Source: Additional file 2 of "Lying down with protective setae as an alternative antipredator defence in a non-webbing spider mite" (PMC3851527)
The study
P. citri is a plant-feeding spider mite that does not build protective webs. The authors ask how adult females fare against predatory mites, looking at their posture on the leaf and their long dorsal setae (hairs), including tests with females whose posture was altered or whose setae were plucked off.

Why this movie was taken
After the seta-removal experiment, the authors video-recorded a starved female predatory mite, Euseius sojaensis, with an untouched (hairy) adult P. citri female lying on a grapefruit leaf square, to see an encounter at close range. P. citri has a vivid body colour and very long dorsal setae; a starved predator is transparent and turns vermillion after consuming prey. Adult females of both species are up to about 0.5 mm long. Single view, no fluorescent markers. The printed clock runs from 16:25:29 to 16:25:36 (about 7 s). The tick-mark scale at left and the other on-screen numbers are not explained. More than one mite is visible; the paper does not say which P. citri is the target.

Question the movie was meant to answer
What do the predator and the P. citri female each do during a close encounter, and what part, if any, do the setae play?

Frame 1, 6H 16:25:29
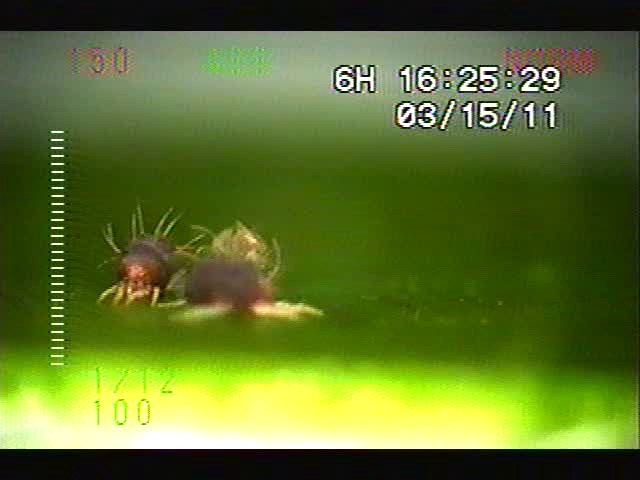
Two kinds of mite meet here on a leaf. Panonychus citri is a slow, sap-feeding spider mite without a protective web, so its defence must lie in its own body and posture. Its long dorsal setae are stiff cuticular hairs, and in mites generally such hairs can be mechanosensory as well as physical spacers. Euseius sojaensis is a phytoseiid predator: these mites are essentially blind, explore by touch and chemical sense with the front legs and palps, and must get their short chelicerae to the prey's cuticle to pierce it and suck out the contents. The encounter therefore tests whether standing setae keep those mouthparts at a distance, and whether the female fights, flees or stays still.

At the start, the predator is probably the pale, translucent mite low against or just behind the back of the nearer dark mite. Its lack of colour fits a starved animal that has not yet fed. The two pigmented mites are probably P. citri. One bears a fan of erect setae. The nearer one rests low with its legs spread on the leaf, and the long, curved strands that stand on either side of the predator are probably this mite's own dorsal setae, so the predator seems to be already among them. Neither contact nor which mite is the target can be settled from this frame.

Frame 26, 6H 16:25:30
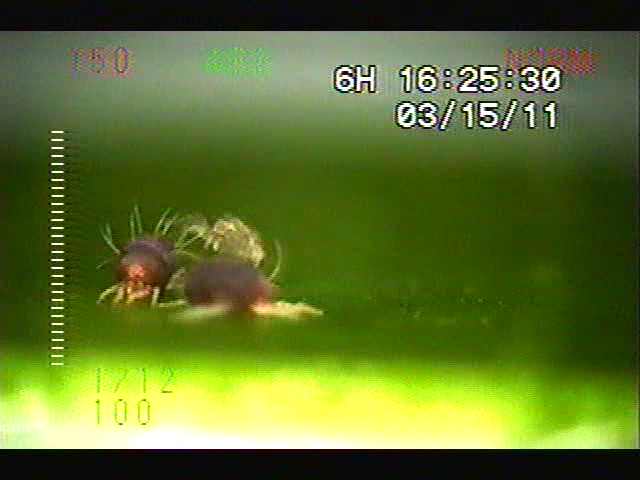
The predator turns toward the setae-bearing P. citri and begins probing it, while both pigmented mites stay put. Within the second, the pale mite swings its front end around beside or over the nearer mite's back, and its forelegs reach into the space at the edge of the neighbour's fan of setae. The reach starts abruptly about half-way through and builds from there. Phytoseiids use the first legs as feelers, so this is probably touch and chemical sampling rather than a strike. The forelegs overlap the outer setae, but this view cannot prove contact, and the predator's body remains outside the fan.

The P. citri female neither walks off nor visibly strikes back, and her setae stay erect, which fits a passive defence but does not yet test it. The curved seta of the nearer mite on the predator's far side keeps its place as the predator moves, so the predator is not visibly pushing it.

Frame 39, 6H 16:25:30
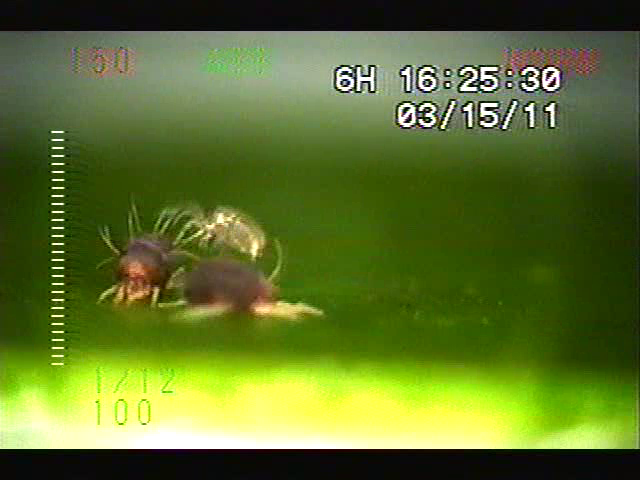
The predator keeps probing the setae-bearing female but gains little ground. Its forelegs sweep quickly up and down at the edge of her fan, changing position several times in a fraction of a second while its body barely advances. Such tapping fits a nearly blind phytoseiid sampling touch and contact chemicals before deciding whether to bite. The body does lift and flatten into a longer arch, front end toward her, and leaf background now shows between it and the nearer mite's back. The predator is therefore held clear of that mite's cuticle, either standing behind her or propped on her setae.

The female takes no step and makes no visible counterstrike, but she is not quite motionless. Her whole fan leans slightly away from the predator, its far-side setae shifting by about a twentieth of a seta's length. Because these untouched setae move as well, she is probably tilting her body, or being tilted, rather than having single hairs bent. The predator's forelegs overlap her near-side setae, so contact cannot be separated from overlap. The spacing fits setae acting as a passive barrier: the forelegs reach among them, while the predator's front end, with its short chelicerae, stays outside. Hesitation before an attack would look the same so far.

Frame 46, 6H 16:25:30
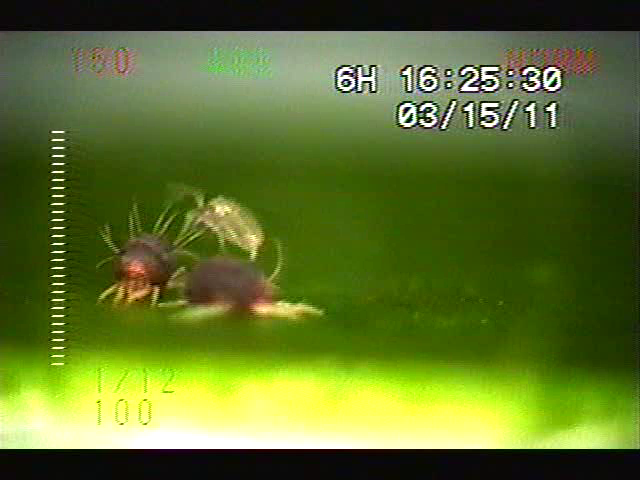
The predator changes the direction of its reach: it lifts its forelegs out of the female's near-side setae and extends them over the tips. The lift is quick. The legs then hold briefly in an arch above the fan before flicking up again, blurred, as its front end rises slightly. This is probably still sensory searching, perhaps for a way over the setae, although a startle after touching them could also raise the legs. A slender strand now shows beneath its body, either a supporting leg or a seta of the nearer mite.

With the forelegs clear, the two upper near-side setae stand straight and unbent, rooted in the female's back. Lower down, more than one straight strand runs from her flank to the predator's front end. Only one such side strand was there at the start, so at least one of these is probably a predator leg or palp reaching close to her cuticle. The predator's front end still stays about a seta's length away, which fits a barrier without proving contact. She neither steps away nor visibly strikes, and no bite is seen.

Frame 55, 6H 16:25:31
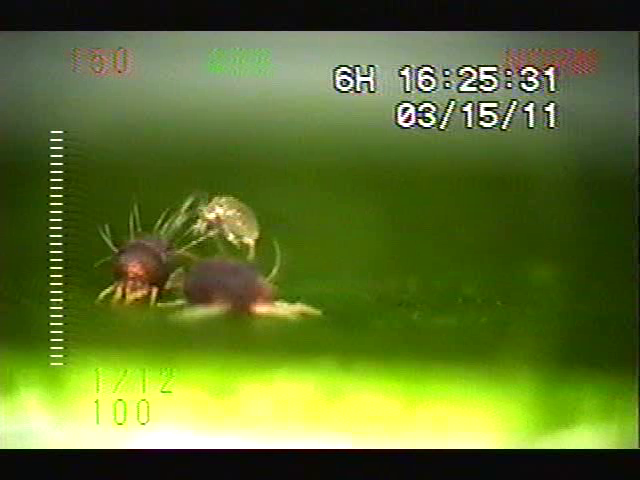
The predator gives up the reach over the top and brings its forelegs back down among the female's near-side setae, still without getting its body any closer. The arched legs first draw in toward its front end. They then drop into the fan within a fraction of a second, one staying raised briefly before they stretch along the setae again. Alternating between routes looks like a touch-guided search for a gap, though it could also be repeated sampling before an attack.

Meanwhile its body changes from a long, flat arch to a shorter, rounder hump, with more leg segments showing beneath the front. It is probably gathering its legs and hunching, either recoiling slightly or bracing to push, although a turn relative to the camera would also shorten it. A thin straight line still joins the female's flank to the predator's underside, but it runs longer than her side seta, so it is probably a leg lying along that seta and reaching near her cuticle. She takes no step, and her fan swings back upright by about a twentieth of a seta's length, undoing part of its earlier lean. Any protection so far appears passive, and no bite is visible.

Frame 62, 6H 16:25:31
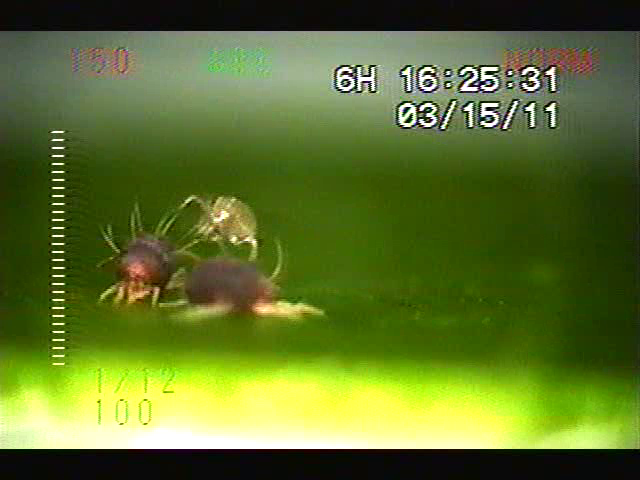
The predator pulls its forelegs out of the female's fan again and rests at least one limb over the seta tips, so it is repeating a route it already tried rather than advancing. The legs stay blurred among the near-side setae at first, then lift quickly and settle into a crisp arch that holds at the end. The limb's far end now lines up with the tip of a standing seta. This is probably touch at the tip, although overlap in this view could look the same.

The predator's body stays hunched and becomes slightly more compact, with its front end no nearer to her. That favours a small recoil or holding back over a push, but a slight turn remains possible. A lower strand still links it to her flank and is probably a leg lying along her side seta, so the gap cannot be credited to setae under load. Neither P. citri visibly steps or strikes, and no bite is seen.

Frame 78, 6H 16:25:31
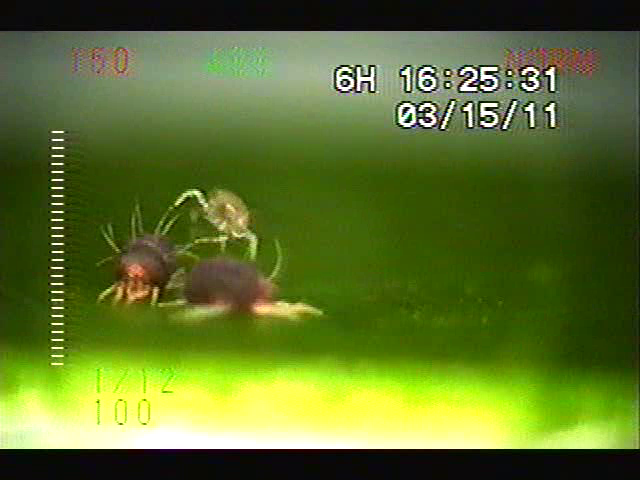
The predator parks one limb at the seta tips and raises its body, so it now keeps its front end clear of the female while staying attached to her fan. The crisp arched limb barely moves for about half a second, its far end aligned with a standing seta. Such stillness, after the fast sweeping before it, suits a foothold at least as well as a feeler. Behind it, the rounded body becomes a slanted one and lifts, its underside turned partly toward her. Leaf background opens between its front end and her flank, and a lower, jointed leg reaches out level toward her side, ending along her side seta. The predator is probably spreading its legs over several supports. Rearing before a lunge would look similar.

The upper near-side setae stay straight. Her whole fan leans slightly toward the predator, by a few hundredths of a seta's length, as a light pull on the held seta would produce, although she could be shifting by herself. Neither P. citri visibly steps or strikes, and no bite is seen.

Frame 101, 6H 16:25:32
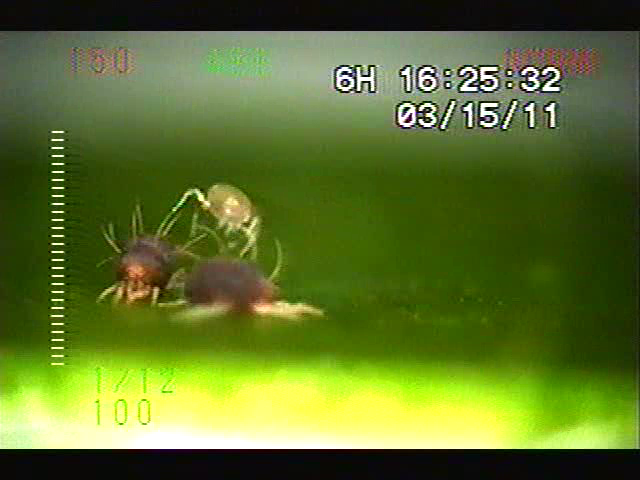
The predator withdraws the leg it had extended toward the female's flank, while its arched limb stays on or over the seta tips, so it abandons the lower approach but keeps its upper hold. The level leg holds for roughly the first half of the interval, then quickly leaves the gap. The remaining legs shift into a bent cluster on the lower far side of the body, which ends slightly raised and more rounded. The arched limb has now kept its place for more than a second, so it is more likely a foothold on the seta than a sampling foreleg. The predator is probably changing its footing, with most of its legs over the nearer mite, although gathering them before another try could look similar.

With the level leg gone, a straight strand rooted in the female's near flank stands alone at the same angle as at the start. It is therefore her side seta, and the leg had been lying along it. The seta shows no lasting bend. She stays put without striking, and no bite is visible.

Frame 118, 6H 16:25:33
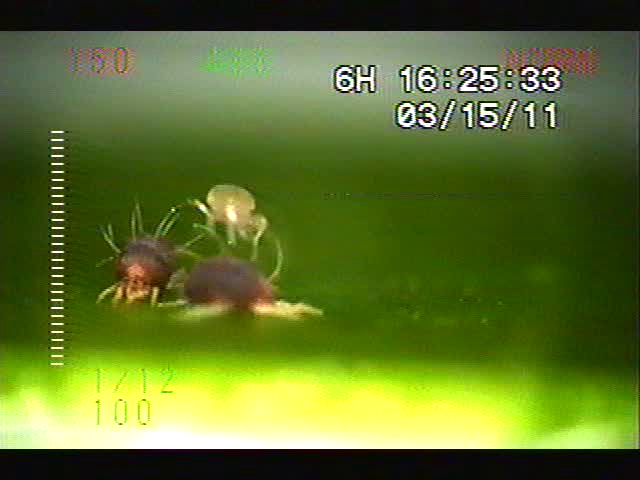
The predator swings its body around above the nearer mite while one limb stays at the neighbour's seta tip, and it is probably turning its front end away from that neighbour. Its slanted body turns gradually into a broad, smooth, rounded outline with no legs on its upper part, while the legs regroup beneath and on the far side, where one bows outward and down as if taking the weight. In phytoseiids the legs attach to the front half of the body, so the smooth raised end is probably the rear and the leg cluster marks the front, although changing footing for another try is not excluded.

The arched limb sinks and thins over the same period, until its visible outer part meets the tip of a standing seta. The straight strand below that point stays rooted in the female's back, so the seta itself continues the line. This makes hold or touch at the tip more plausible. Legs beneath the predator end near the nearer mite's curved setae, so it may be propped on these as well.

The held seta does not clearly bend, so the load on it is light. The female neither steps nor visibly strikes, and no bite is seen; any protection still looks passive.

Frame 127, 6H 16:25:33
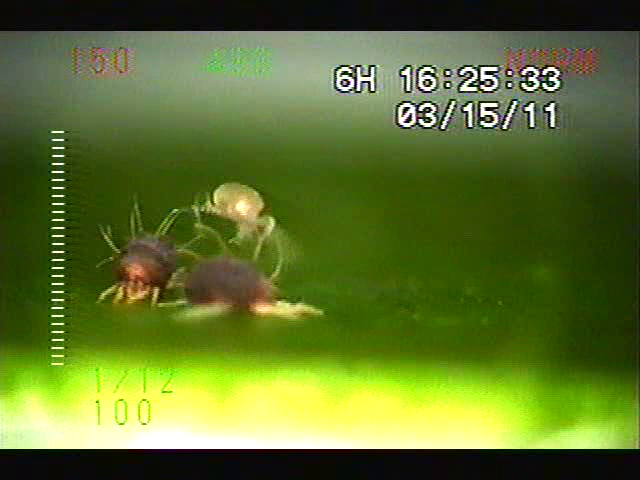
The predator goes on turning away from the setae-bearing female: its smooth, leg-free end now slants toward her seta tips, and its body moves slightly farther off. A blurred limb comes and goes on its far side, over open leaf and along the nearer mite's outer seta. This is the fastest-moving limb, while the one reaching the neighbour stays in place, so it is probably a foreleg sweeping for a way on, and the probing has moved to that side. A hind leg seeking footing is less likely.

The limb resting on the neighbour's seta tip first sinks and straightens gradually, as it would if left trailing behind the departing body. At the end several short, blurred leg segments crowd between the predator and the tips, and one limb drops toward a curved seta rooted in the nearer mite's back, perhaps to take hold there, although overlap could mimic contact.

The female's two near-side setae still stand straight and separate for most of the interval. Her fan leans slightly away as a whole, but she neither steps nor visibly strikes, and no bite is visible.

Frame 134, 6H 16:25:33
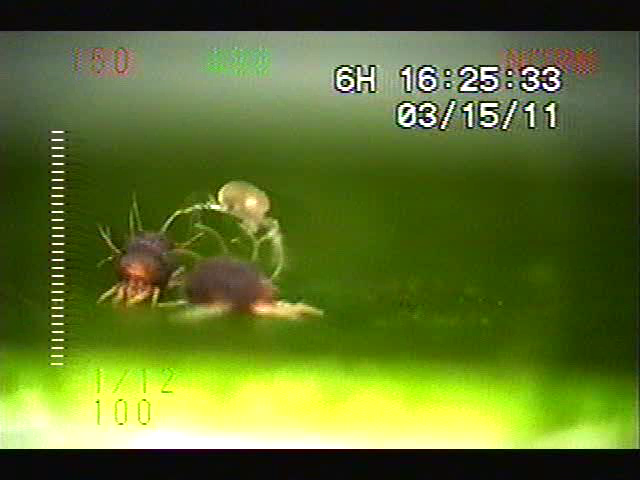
The predator draws away from the setae-bearing female while still attached to her, and her setae probably bend under the pull, the clearest load on them so far. Early on, her two near-side setae stand straight and separate, with short, blurred leg segments flickering at their tips. Within about a tenth of a second, one continuous curved line replaces both. It runs from her back to the predator's raised end and holds as the body eases away and slants more. If a leg simply lay along the setae, at least one straight seta should still show beside it. A limb that has hooked them and drawn them together toward the predator fits better, though overlap still hides where leg ends and seta begins.

The limb lowered toward the nearer mite lifts clear, leaving that mite's curved seta in place. On the far side, a jointed leg meets another of her setae part-way up its length, so the predator is probably standing on setae there, while a blurred limb beyond it keeps sweeping. The pulling limb is probably a hind leg trailing on its last foothold. The female does not step or visibly strike, and no bite is seen.

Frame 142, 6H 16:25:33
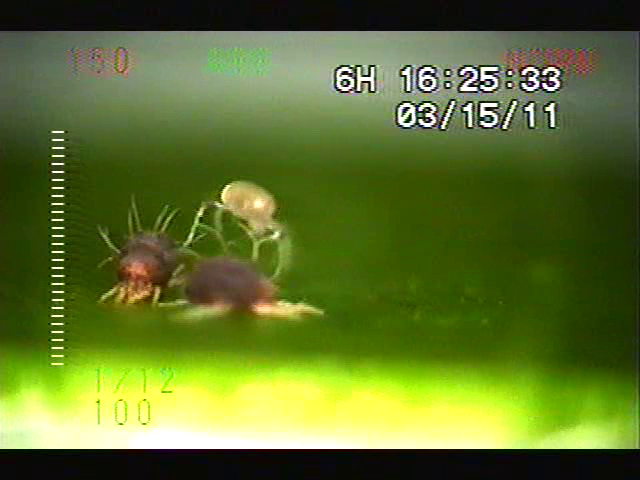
The predator lets go of the female's upper near-side setae, and they spring back. A jointed limb first drops steeply from the predator's raised end to her flank while the curved line to her back persists. Then, within about a tenth of a second, the curve disappears and two straight, separate setae stand in its place. At mid-height they now stand roughly a tenth to a fifth of a seta's length farther from the predator than the curve did. This strongly favours bent setae recoiling on release, as stiff elastic hairs in sockets should. Her whole fan also leans away slightly, as if a pull on her had ended.

The lowered limb ends near her cuticle beside the side seta, which still shows behind it at its usual, flatter angle. A limb can therefore reach in among the setae, while the predator's body stays back at about leg's length and eases farther away. If the raised, leg-free end is its rear, this is a hind leg shifting its foothold rather than a new attack. The limb on the far side sweeps fast and blurs, probably a searching foreleg. The female takes no step and makes no strike, and no bite is visible.

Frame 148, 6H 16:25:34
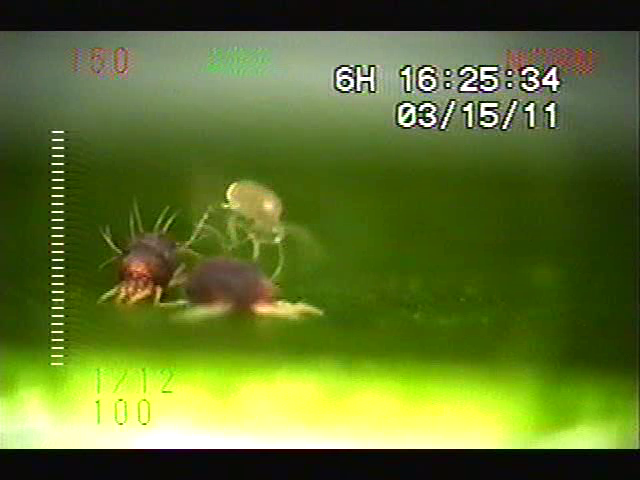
The predator shifts farther from the setae-bearing female and is probably about to break off. Its body eases back gradually while one bent limb keeps its end at her flank, as a trailing hind leg would. At the end this limb's bridge to the body fades, and a broad, faint blur appears beside the raised end, so it is probably being pulled free. The steep part still visible at her flank belongs to this limb: her side seta shows separately beside it, at its usual flatter angle, and is not being lifted.

On the far side the blurred limb swings from hanging down to reaching outward over open leaf. Such free, fast sweeping fits a sensory foreleg, which supports the reading that the predator's front end now faces away from her and that the raised, rounded end is its rear. The female's upper setae stand straight and separate again. She stays in place with no step, and no bite or strike is visible.

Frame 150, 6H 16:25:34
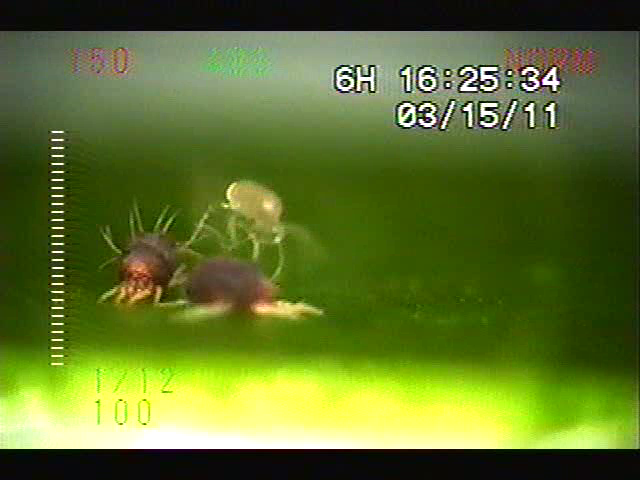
Neither mite visibly changes over this very short interval: the predator stays drawn back, propped over the nearer mite, and the *P. citri* females stay in place with their setae erect. The stillness says nothing about a pause, because the recording repeats the same instant here, with even the sweeping limb blurred in the same position.

The steep strand at the setae-bearing female's flank is most likely the outer part of the predator's limb, because its link to the body is faint but its line points there. Her side seta lies beside it at a flatter angle and carries no visible load. The spacing still fits a passive barrier, but a predator that had simply turned its search elsewhere would look the same. The smooth raised end is probably its rear, though this instant adds no new evidence, and no bite or counterstrike is seen.

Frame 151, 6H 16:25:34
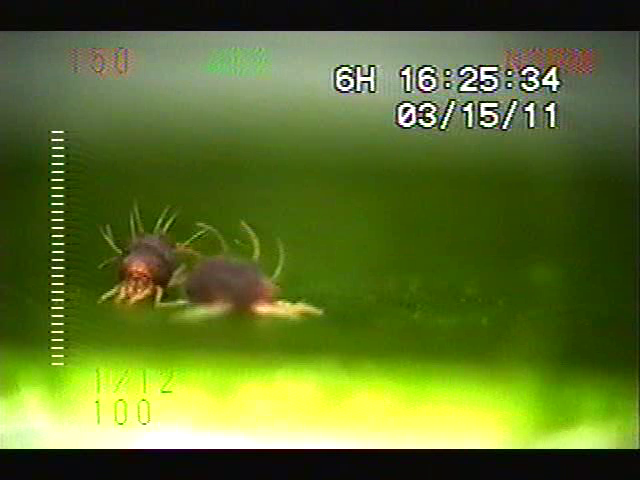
The predator breaks off the encounter abruptly: within about a tenth of a second it is gone from above the nearer *P. citri*, leaving both prey in place with no visible bite or counterstrike. The exit is too fast to follow, so a quick run, a fall or a drop out of sight behind the mite all remain possible. The prey and the leaf carry on without a jump, so a cut in the recording is unlikely.

Its departure uncovers three long, curved setae standing on the nearer mite's back. The middle one stands where a supporting leg had seemed to reach her back, so that support was at least partly a seta, and the predator was probably perched on or among her setae rather than standing on her cuticle. The nearer mite may therefore also have been a target, or simply a platform, with her setae holding the predator's body about a seta's length above her.

The steep strand at the neighbour's flank leaves together with the predator, which shows that it was a predator limb. Her side seta stays at the same flatter angle as before, so it neither recoils nor shows that it had been lifted.

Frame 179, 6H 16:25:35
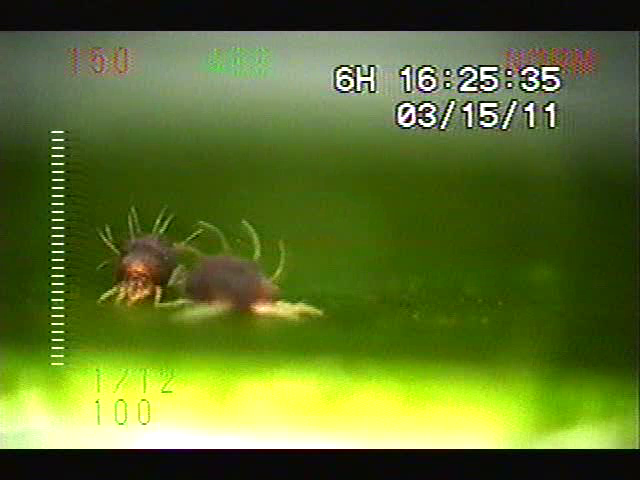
The two *P. citri* stay where they are after the predator's departure, neither fleeing nor making any large change of posture. The predator does not come back into view, so the break in the encounter lasts at least this interval, though it could still be hidden behind them. Both bodies stay dark and rounded, with no visible sign of fluid loss, but a small puncture would not show here. The setae-bearing female rocks very slightly, her fan leaning by about a twentieth of a seta's length and then holding, which could be settling after the disturbance.

With nothing pressing on them, the nearer mite's three setae keep the same arching curves. Their curvature is therefore probably their resting shape, and a curved seta alone should not be read as one bent by the predator. The neighbour's side seta also keeps its angle apart from moving with her body. The pattern still fits passive protection: the setae stay erect without any visible action by the females. Loss of interest by the predator would leave the same scene.

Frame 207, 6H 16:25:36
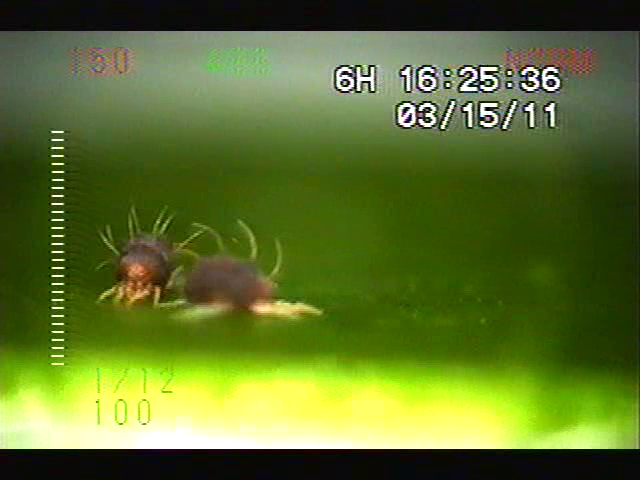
The predator stays out of view for another second, and the nearer *P. citri* makes a small posture adjustment without leaving. Her back and its three long setae ease gradually toward the neighbour and then hold, while the pale legs at her far end stay planted. The setae move with her back and keep nearly the same curves, so she is probably rocking her body over fixed feet rather than moving individual hairs. This could be settling after the disturbance or an ordinary shift of stance. It comes too late to have driven the predator off.

The setae-bearing neighbour stays still with her fan spread. Both females remain dark and rounded, with no visible injury, though a small puncture could be missed. Overall, the predator probed at close range and left without a visible bite, while neither female visibly fought or fled. This fits setae acting as passive spacers, but without plucked females to compare, the movie alone cannot show that they caused the retreat.

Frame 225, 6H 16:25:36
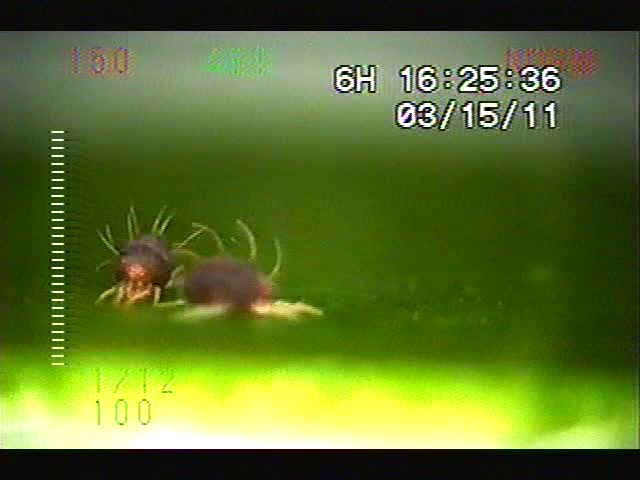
The two *P. citri* females hold still and the predator stays out of view, so nothing visibly changes over this short interval. The nearer mite keeps the stance she had just settled into, without rocking back or leaning further. That makes her earlier shift look like a single small adjustment rather than the start of walking away or a repeated defensive movement.

Her three long setae keep their arched curves, and the neighbour's fan stays spread with no predator touching it. Both females therefore keep their setae erect without visible movement, as expected of stiff cuticular hairs that stand ready at little cost. This stillness fits a passive defence, but it cannot show why the predator left or whether it will return, and it does not settle which female was the target.

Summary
*Panonychus citri* relies on its body and posture rather than a protective web; its stiff dorsal setae can act as spacers and possibly touch sensors. Phytoseiids find prey mainly by touch and chemicals, and must bring short chelicerae to the cuticle. At 16:25:29 the pale predator, probably *Euseius sojaensis*, is low against or behind the nearer female's back, among her curved setae. From :30 to :31 it faces the neighbour and taps quickly at her fan, alternating between reaching over the tips and among the setae, while her whole fan leans away slightly and swings back. From :31 to :33 one limb stays parked on a seta tip as the body rises to about a seta's length above the nearer female and, probably, turns its front end away. During :33 the moving predator probably draws the neighbour's two near-side setae into one curve; they spring back straight when released. During :34 it vanishes within about a tenth of a second. The setae uncovered on the nearer female suggest it was perched on or among them. Neither female visibly strikes or flees; the nearer one makes one small, late shift.

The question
The movie answers this partly. The predator probes repeatedly with its forelegs (:30 to :31), lifts and turns (:31 to :33), then leaves (:34) without a visible bite. It still looks pale when last seen, though so short an encounter might not colour it. Both females stay in place with setae erect, moving only by slight tilts, so any protection appears passive. The setae plausibly hold the mouthparts away: limbs reach among them, even close to the neighbour's flank, while the predator's body rides near or above their tips. At :33 they probably also bend and recoil, the best sign of contact. They may serve the predator as footholds too. The target is uncertain, and the exit could be a run or a fall. With no plucked female here, the movie cannot show that setae caused the retreat.

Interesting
1. Two near-side setae of the neighbour merge into one curved line during :33, then stand straight and separate again about a tenth of a second after it breaks, farther from the predator. This fits elastic, socketed setae hooked by a trailing leg. Confidence is moderate to high for bending, low for any effect on the predator. High-speed two-angle video and pulling single setae with a fine probe would test this.

2. The predator is probably propped across both females' setae. Close neighbours might share protection, or offer a platform for attack. Confidence is moderate for the perch, low for its effect. Compare attacks on single and paired females, plucking one or both.

3. The neighbour's fan tilts by about a tenth of a seta's length during the first probing, and the nearer female rocks over planted feet only after the predator leaves. Setae may signal touch while larger movements are suppressed, or the females are pushed and then settle. Confidence is low. Deflect setae with a microprobe, with sham controls, and time their movements; recording from setal sensory neurons would test sensation.

